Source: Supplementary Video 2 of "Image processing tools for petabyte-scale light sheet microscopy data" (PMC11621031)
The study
The authors present PetaKit5D, software for reading, writing, deskewing, deconvolving and stitching very large light sheet datasets, and show it on several kinds of sample.

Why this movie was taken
It is an example of long-term 3D imaging of many living cells over a large field. Pig kidney epithelial cells (LLC-PK1), with no treatment described, were grown on bead-coated coverslips and imaged at 37 °C by lattice light sheet microscopy. Orange is an mEmerald endoplasmic reticulum marker (the caption says Connexin, the Methods say Calnexin); blue is mCherry-H2B, marking chromosomes and nuclei. There are 301 time points 89 s apart; the whole processed volume is 1,015 × 378 × 15.2 µm. The two frames supplied show single views at different magnifications (scale bars 5 µm, then 30 µm), with clocks reading 0:00:00 and 7:26:35. How the view changes between them, and whether the clock restarts, is not stated.

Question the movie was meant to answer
What do individual cells, their nuclei and their endoplasmic reticulum do over several hours, and can this be followed across a large field?

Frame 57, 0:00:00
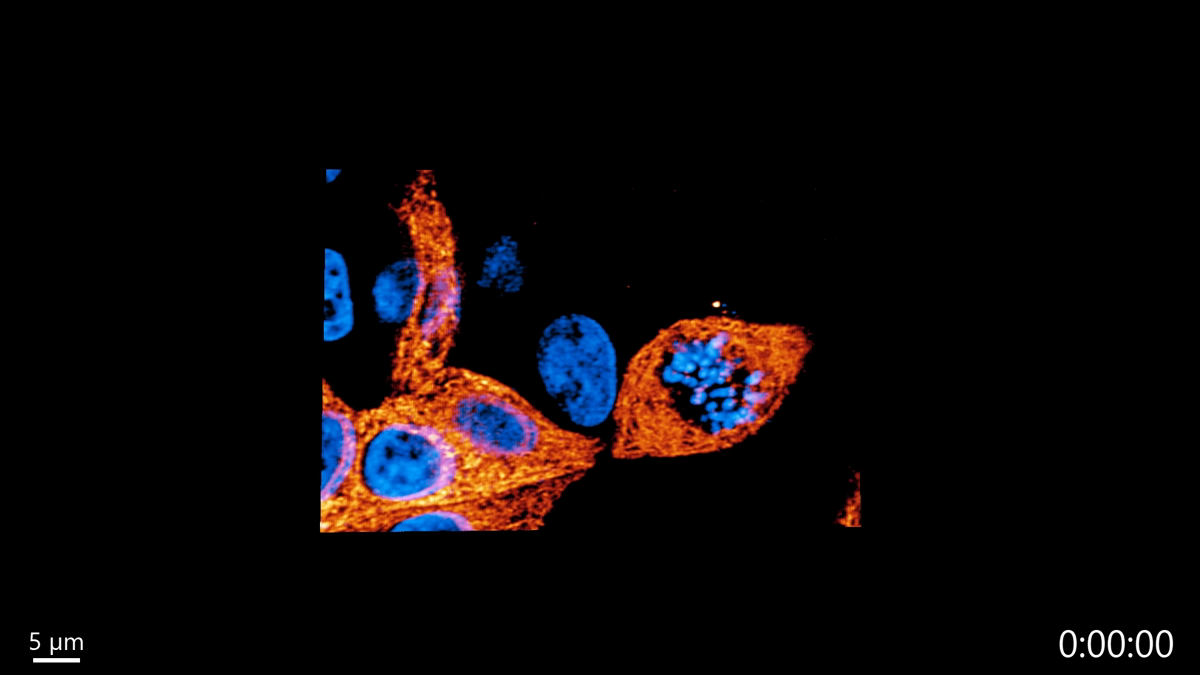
These pig kidney epithelial cells spread on glass and divide in place. Each carries its genome on histone-wrapped chromatin, reported by mCherry-H2B, and a continuous ER whose membrane also forms the nuclear envelope. The mEmerald marker fills a cytoplasmic meshwork and rims the nuclei, which fits Calnexin, an ER membrane chaperone, rather than Connexin, which would be expected to gather in junctional plaques. In cycling cells generally, mitotic kinases condense the chromosomes and disassemble the envelope, whose membranes merge into the ER and later re-wrap the daughter genomes. The recording can follow this remodelling, along with cell movement, for hours.

Most cells here are in interphase: their nuclei are smooth ovals with dispersed chromatin and H2B-poor holes, probably mostly nucleoli. One cell is in mitosis. Its chromosomes are separate, compact bodies with no ER rim around them, and the ER is held outside a clear central zone, probably occupied by the unlabelled spindle. The chromosomes are scattered rather than aligned on a plate, so prometaphase is likeliest, although the gap between two loose groups means one view cannot exclude early anaphase. The cell keeps tapered ends instead of rounding fully, as LLC-PK1 cells often do. Several nuclei lack surrounding ER signal, most likely because their cells express little or no ER marker.

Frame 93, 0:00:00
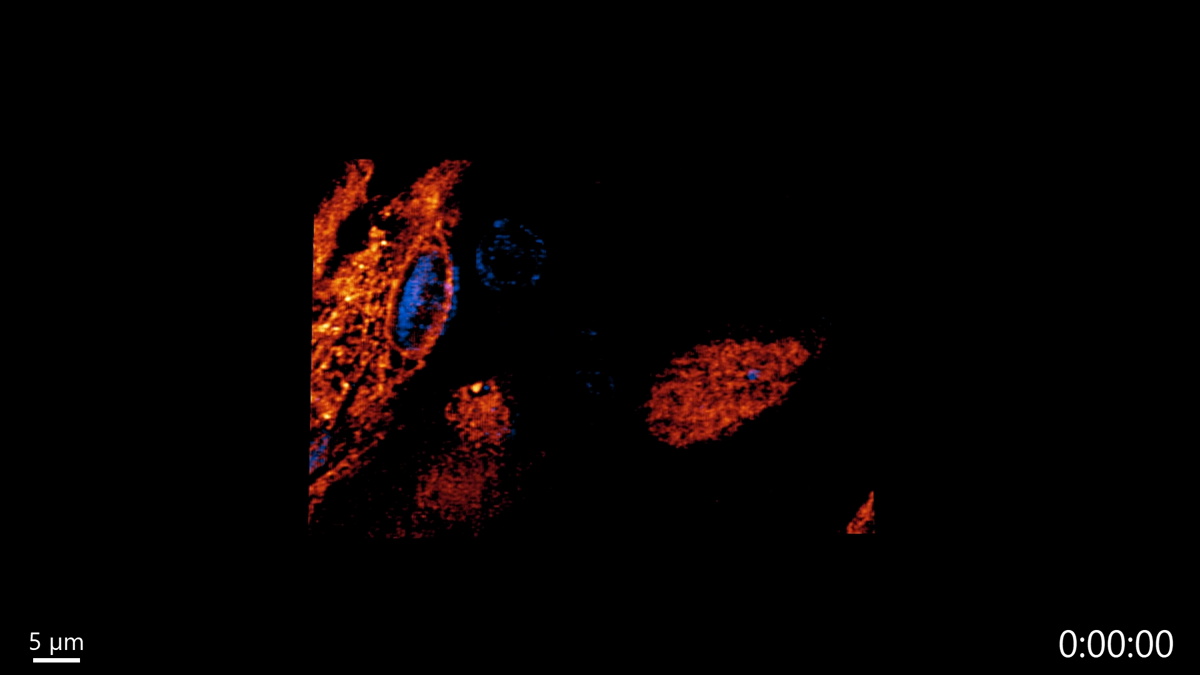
No biological time passes here. The clock stays at zero while the view moves through the cells in depth, so nuclei that shrink and vanish are being cut nearer their caps, not breaking down.

In the mitotic cell, the ER forms a shell around the spindle region. The chromosomes dwindle plane by plane to one small H2B spot, and ER membrane fills the area that was clear at mid-depth. In intermediate planes the chromosomes form a more continuous cluster, so the earlier gap was probably not a clean separation. That favours prometaphase over early anaphase.

The elongated neighbour's interphase nucleus is enclosed by a continuous ER-marked envelope. Its ER opens into a coarser meshwork, probably around unlabelled organelles. Neighbouring nuclei disappear at different depths, so these cells differ in height or partly overlap. The bare nuclei stay without ER signal through every plane shown, which strengthens the reading that those cells express little or no marker.

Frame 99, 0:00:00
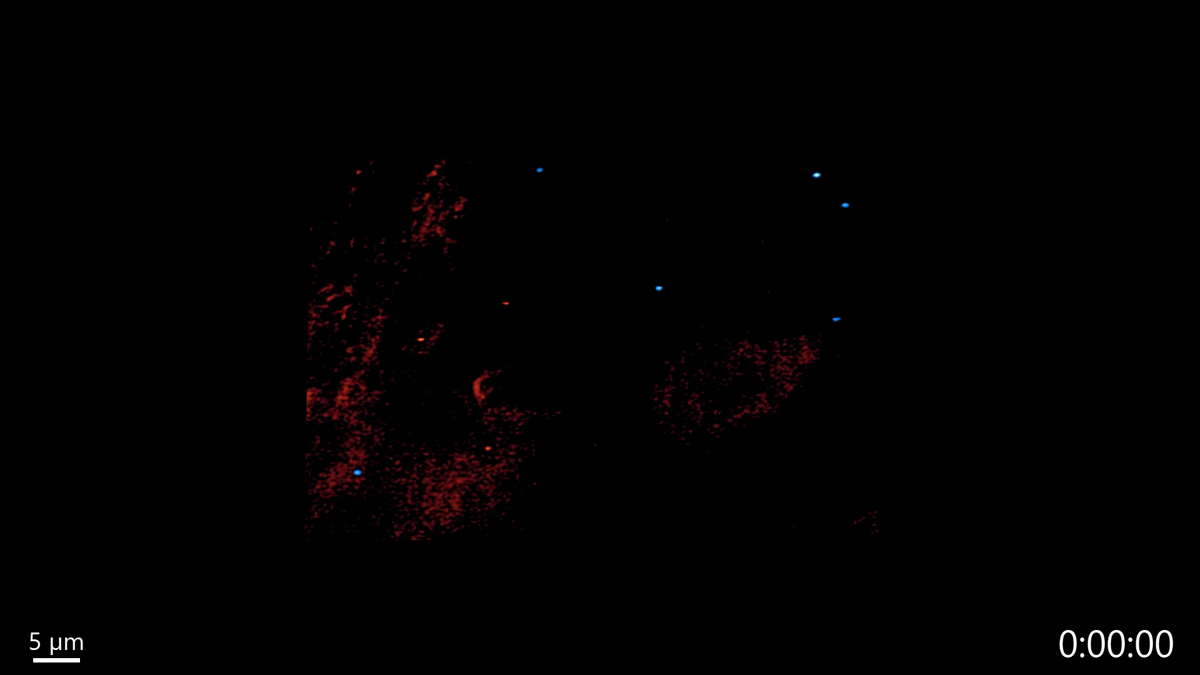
No biological time passes. The optical section now leaves the cells, probably through their basal side, so the fading ER reflects cell geometry rather than ER loss. Sharp, isolated spots, many of them away from any cell, are most likely coverslip beads; those in the H2B channel should not be read as micronuclei or chromosome fragments.

In the elongated cell, the nucleus first becomes a faint H2B patch overlaid by ER, then disappears, leaving sparse ER fragments. Only a thin ER layer therefore seems to lie between this nucleus and the cell's lower surface, as expected for a flattened adherent cell. The mitotic cell's last chromosome signal disappears before its ER, so cytoplasm containing ER separates the chromosomes from the surface.

If those spots mark the coverslip, the earlier "caps" are the nuclei's undersides, and their staggered disappearance may reflect nuclear position or coverslip tilt rather than cell height.

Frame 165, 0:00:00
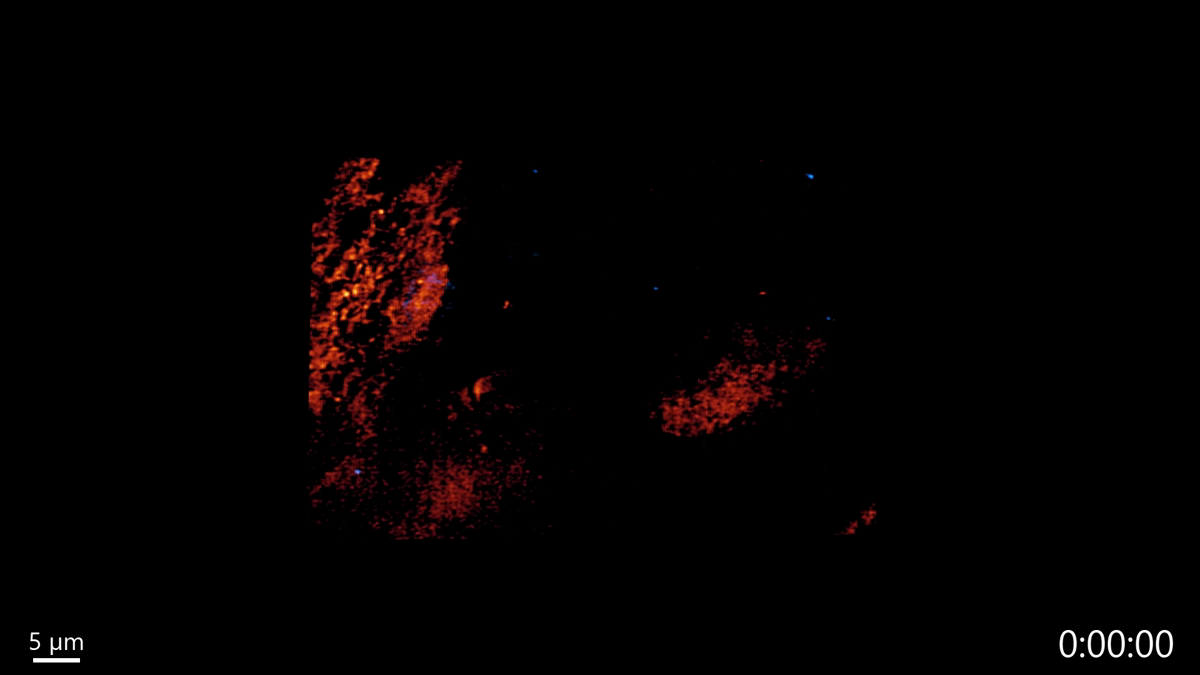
The cells remain at the same instant: the optical section passes beyond them until almost no signal is left, then turns back. ER and chromatin therefore reappear because the section re-enters the cells, not because ER reassembles or a nucleus re-forms.

The return reverses the earlier order. Sparse ER comes first, then a denser meshwork in the elongated cell, and finally a faint H2B patch overlaid by ER, where the section grazes the underside of its nucleus. This repeat supports a thin ER layer beneath that nucleus. The mitotic cell has regained ER but not chromosomes, as expected if its genome is suspended higher in the cytoplasm.

The sharp H2B-channel spots are brightest within a narrow range of depths near the cells' lower limit, which strengthens their reading as coverslip beads. The faint ER haze beyond them is probably axial blur rather than membrane below the cells.

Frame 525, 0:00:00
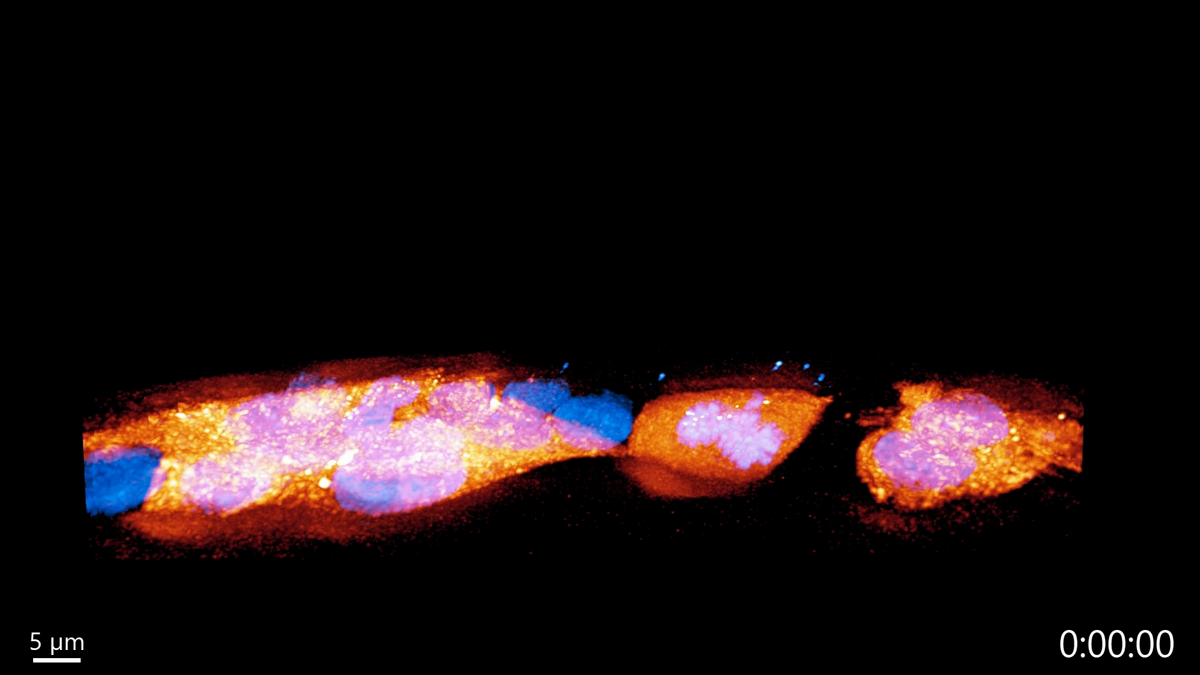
The cells are still held at one instant. The section passes back up through them, then the whole volume is shown and turned toward its side, so nothing here is movement or division.

The mitotic cell's chromosomes now read as one set. Seen from above they form a rosette with arms pointing outward; from the side they form a thinner, ragged, tilted band, with some chromosomes projecting. That fits a late prometaphase disc nearing alignment, with its unlabelled spindle axis probably tilted well toward vertical. I would therefore revise the earlier "scattered" reading: single planes were cutting a tilted disc into pieces.

Beads lie near the cell's flatter edge and its rounded face is opposite, suggesting that it bulges away from the coverslip while its tapered ends persist.

The bare nuclei lack ER signal even in the full volume, again favouring low marker expression. ER appearing across other nuclei is membrane in front or behind, and the newly shown overlapping nuclei need not share a cell.

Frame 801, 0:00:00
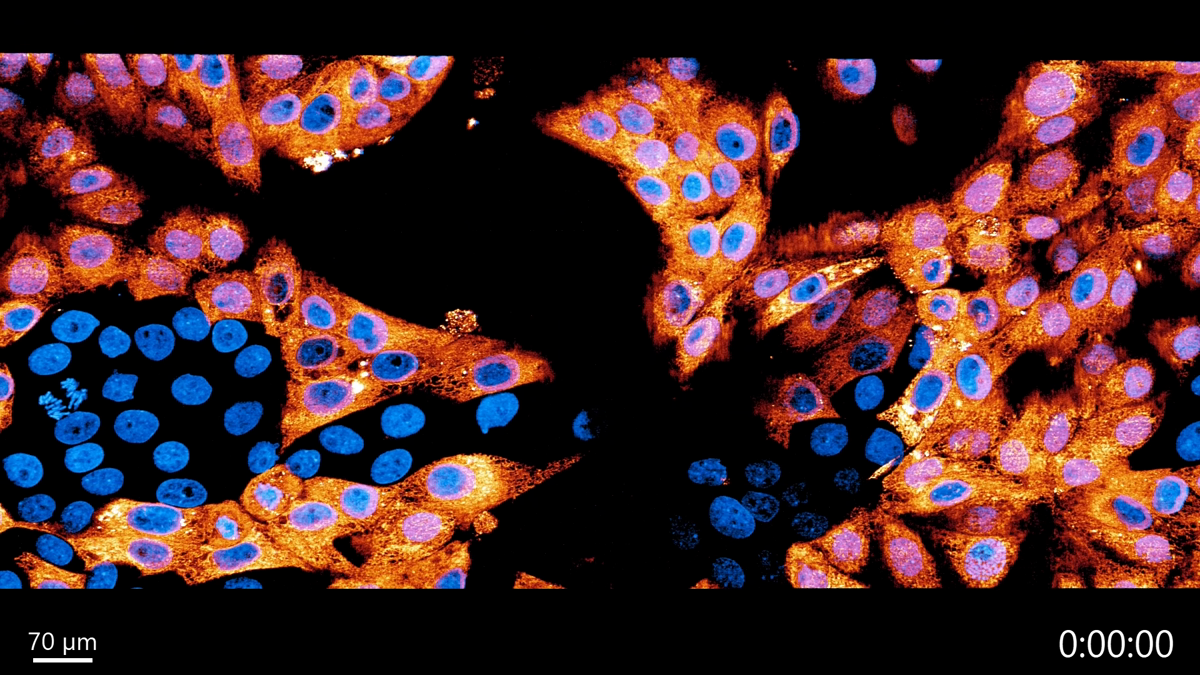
No biological time passes; the view widens from a few cells to the whole culture, then closes on another region. The scale bar apparently lags here, since it would make the nuclei implausibly large.

The epithelium grows as cohesive patches separated by gaps, with tapered cells along many free edges. ER-negative cells occur in contiguous groups of evenly spaced, H2B-positive nuclei. That strengthens the low-expression reading and suggests clones, with daughters staying beside one another and inheriting a lost or silenced ER transgene, although seeding as clumps could look similar. Some apparently empty areas are therefore occupied by cells; those without nuclei may be truly bare.

One ER-negative cell has two neighbouring sets of condensed, comb-like chromosomes, probably separating sisters in anaphase. If so, these cells divide without detectable marker. Elsewhere, a section through the cells cuts some nuclei open inside an ER-marked envelope and leaves others overlaid by ER. The faint, mottled nuclei clustered together are probably grazed near their surfaces; fragmentation is less likely.

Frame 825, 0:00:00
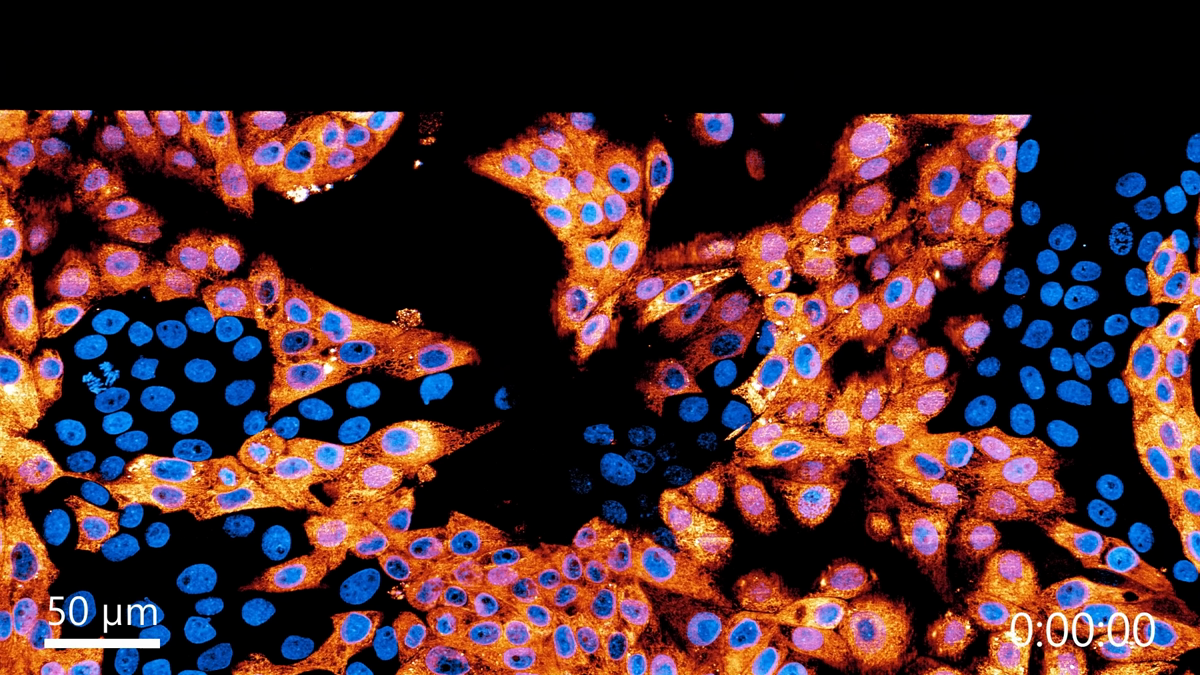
The epithelium is still frozen at one instant. The view widens, and the scale bar now gives believable nuclei, roughly 10-20 µm long.

The wider culture is a mosaic. ER-negative cells form another large group of nuclei bordered by strongly labelled cells, so marker expression changes between neighbours with little grading. That suits clonal loss or silencing of the transgene better than uneven illumination. Part of one border is strikingly straight, so a stitching limit may contribute there, but elsewhere it follows cell outlines.

In one labelled patch, nuclei are smaller and closer together, each ringed by ER. These cells are probably crowded by local proliferation, which in other epithelia limits spreading and narrows nuclei; sectioning height could contribute.

Within the ER-negative group, one nucleus has coarse, thread-like H2B clumps still held in an oval outline. It is probably in prophase, though its envelope cannot be judged without ER label. With the probable anaphase pair, it suggests that these cells cycle normally.

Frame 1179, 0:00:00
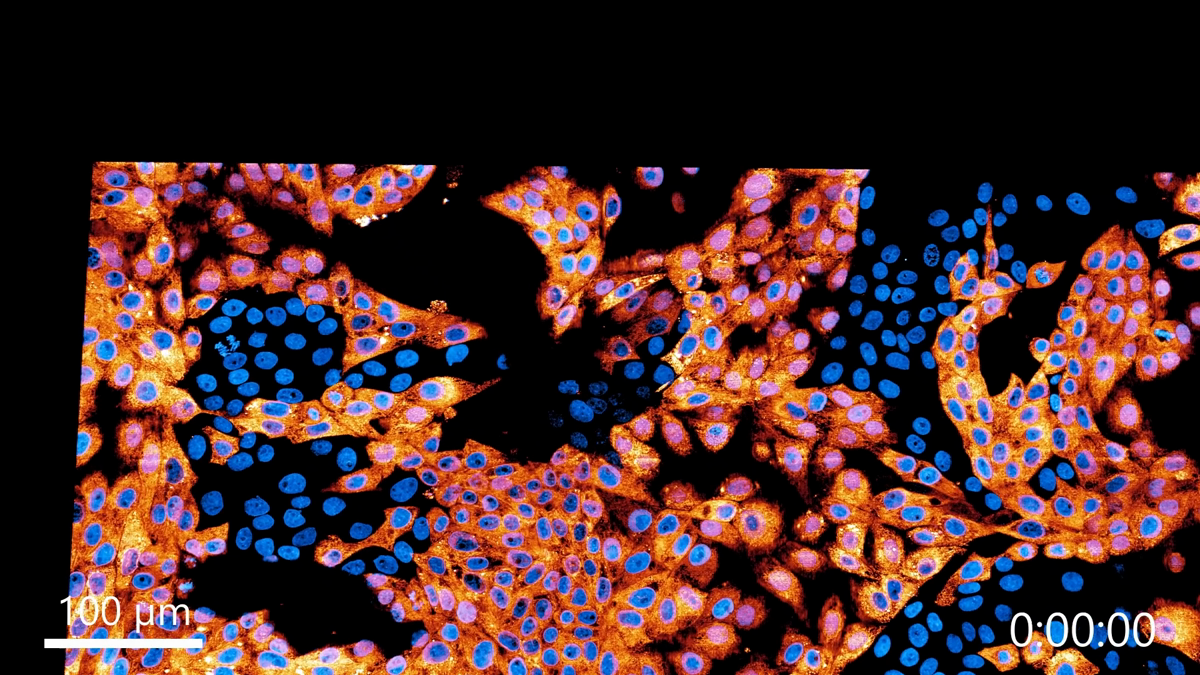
The epithelium is still held at one instant: the view widens to the whole field, then closes in again. The probable anaphase pair keeps the same separation throughout, although anaphase chromosomes normally move apart within minutes.

At full width, the culture is an uneven, subconfluent sheet rather than a uniform monolayer. Tightly packed cells with small nuclei grade into broader cells around them, while looser patches enclose gaps, as expected if colonies are growing and merging at different densities. At one junction, a narrow strand of tapered, ER-labelled cells links patches along the edge of an ER-negative group, probably stretched between their attachments.

Several separate ER-negative groups are present, so marker loss or silencing probably arose more than once, or ER-negative cells were seeded at several sites. One group contains a small island of labelled cells, so these territories are not pure clones; cell mixing or variable silencing probably contributes.

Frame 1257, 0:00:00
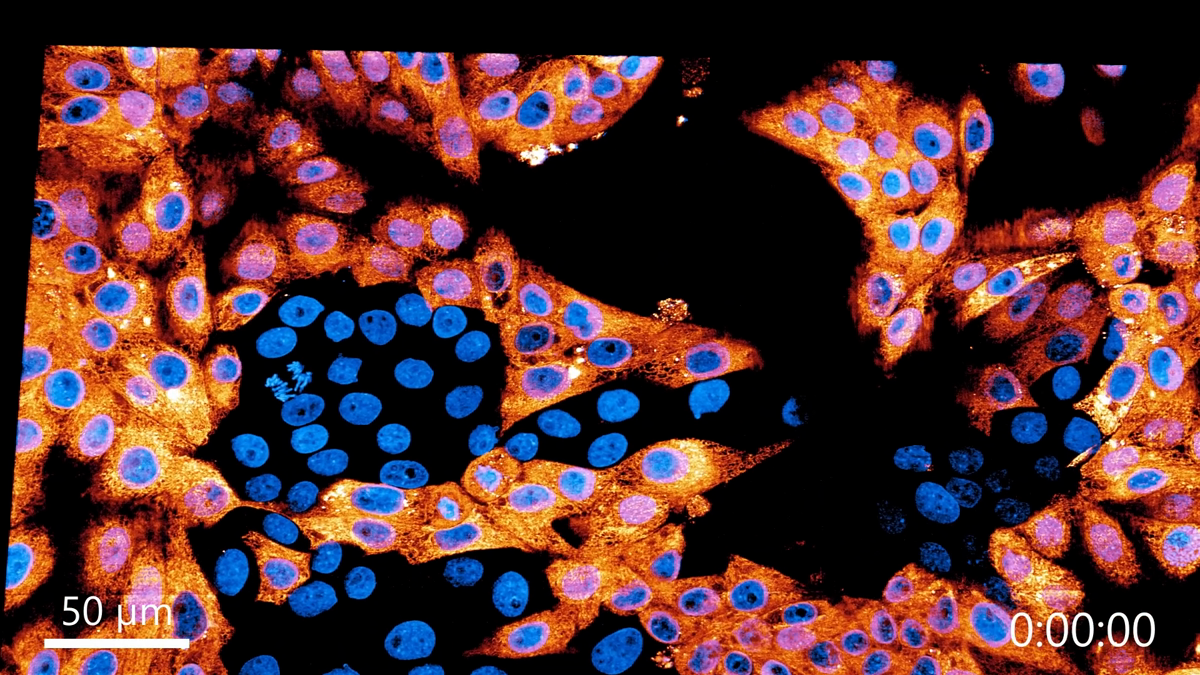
The epithelium is still held at one instant while the view closes in on one part of the culture, so no cell has moved or divided.

The ER-negative territory is smoothly bounded by labelled cells, and its nuclei are evenly spaced, as expected if unlabelled cytoplasm fills the space between them. The condensed chromosomes inside it now read more clearly as two neighbouring, roughly parallel ragged sets, which strengthens the anaphase reading. Another ER-negative nucleus carries a small, nipple-like H2B protrusion, probably a nuclear bleb where the lamina is locally weak, though a small overlapping chromatin body could look similar.

At the free edges, labelled cells keep dense ER around the nucleus and a sparser network toward their tapered tips. Small ER-free holes are probably vacuoles or other unlabelled organelles. A granular, ER-positive cluster without an evident nucleus sits against one edge, probably remnants of a dying cell; its death was not seen.

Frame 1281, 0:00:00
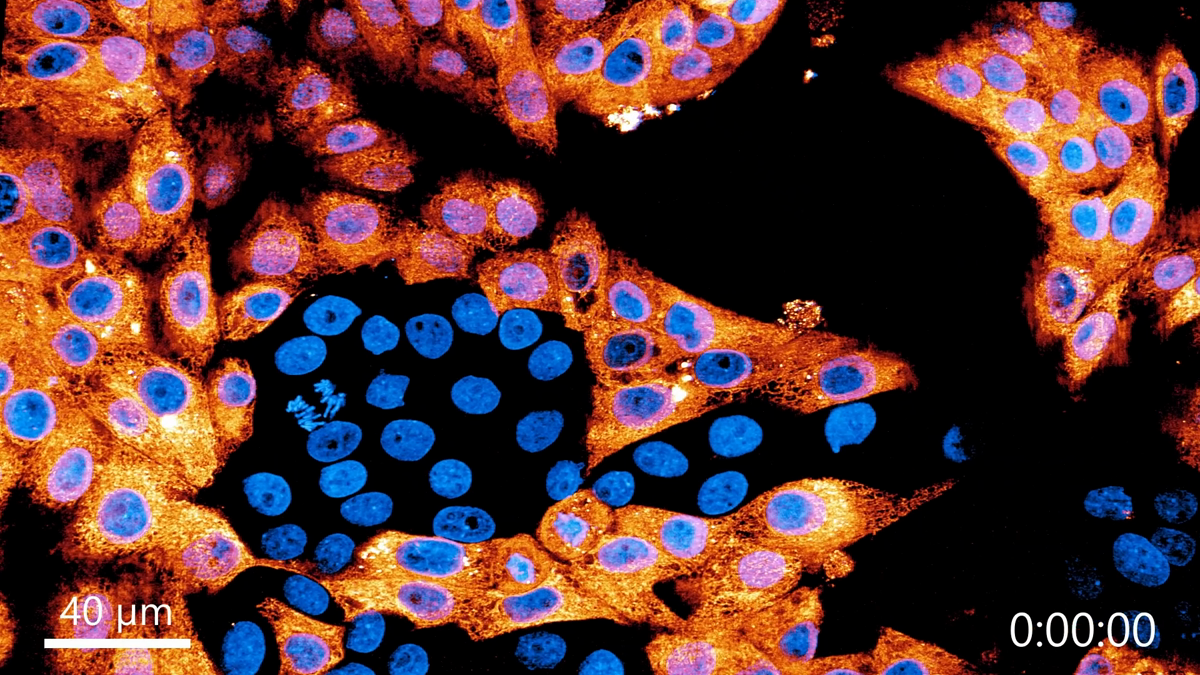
The epithelium is still held at one instant as the view closes in, so the cells have neither moved nor divided. The dividing ER-negative cell has two ragged chromosome sets only about 6-8 µm apart, roughly half the length of a neighbouring interphase nucleus. If these are sisters, it is probably in early to mid anaphase. In animal cells generally, kinetochore microtubules pull sister centromeres poleward while the arms trail, which would explain the uneven outlines.

In the labelled strip bordering this group, one cell has a rounded outline and a small, irregular, bright H2B mass surrounded by ER. It could be rounding in mitosis or shrinking with condensed chromatin as it dies; a single instant cannot separate these. Elsewhere, some labelled cells have closely paired nuclei of similar size, probably recent sisters that stayed adjacent, although binucleate cells or chance neighbours could look alike.

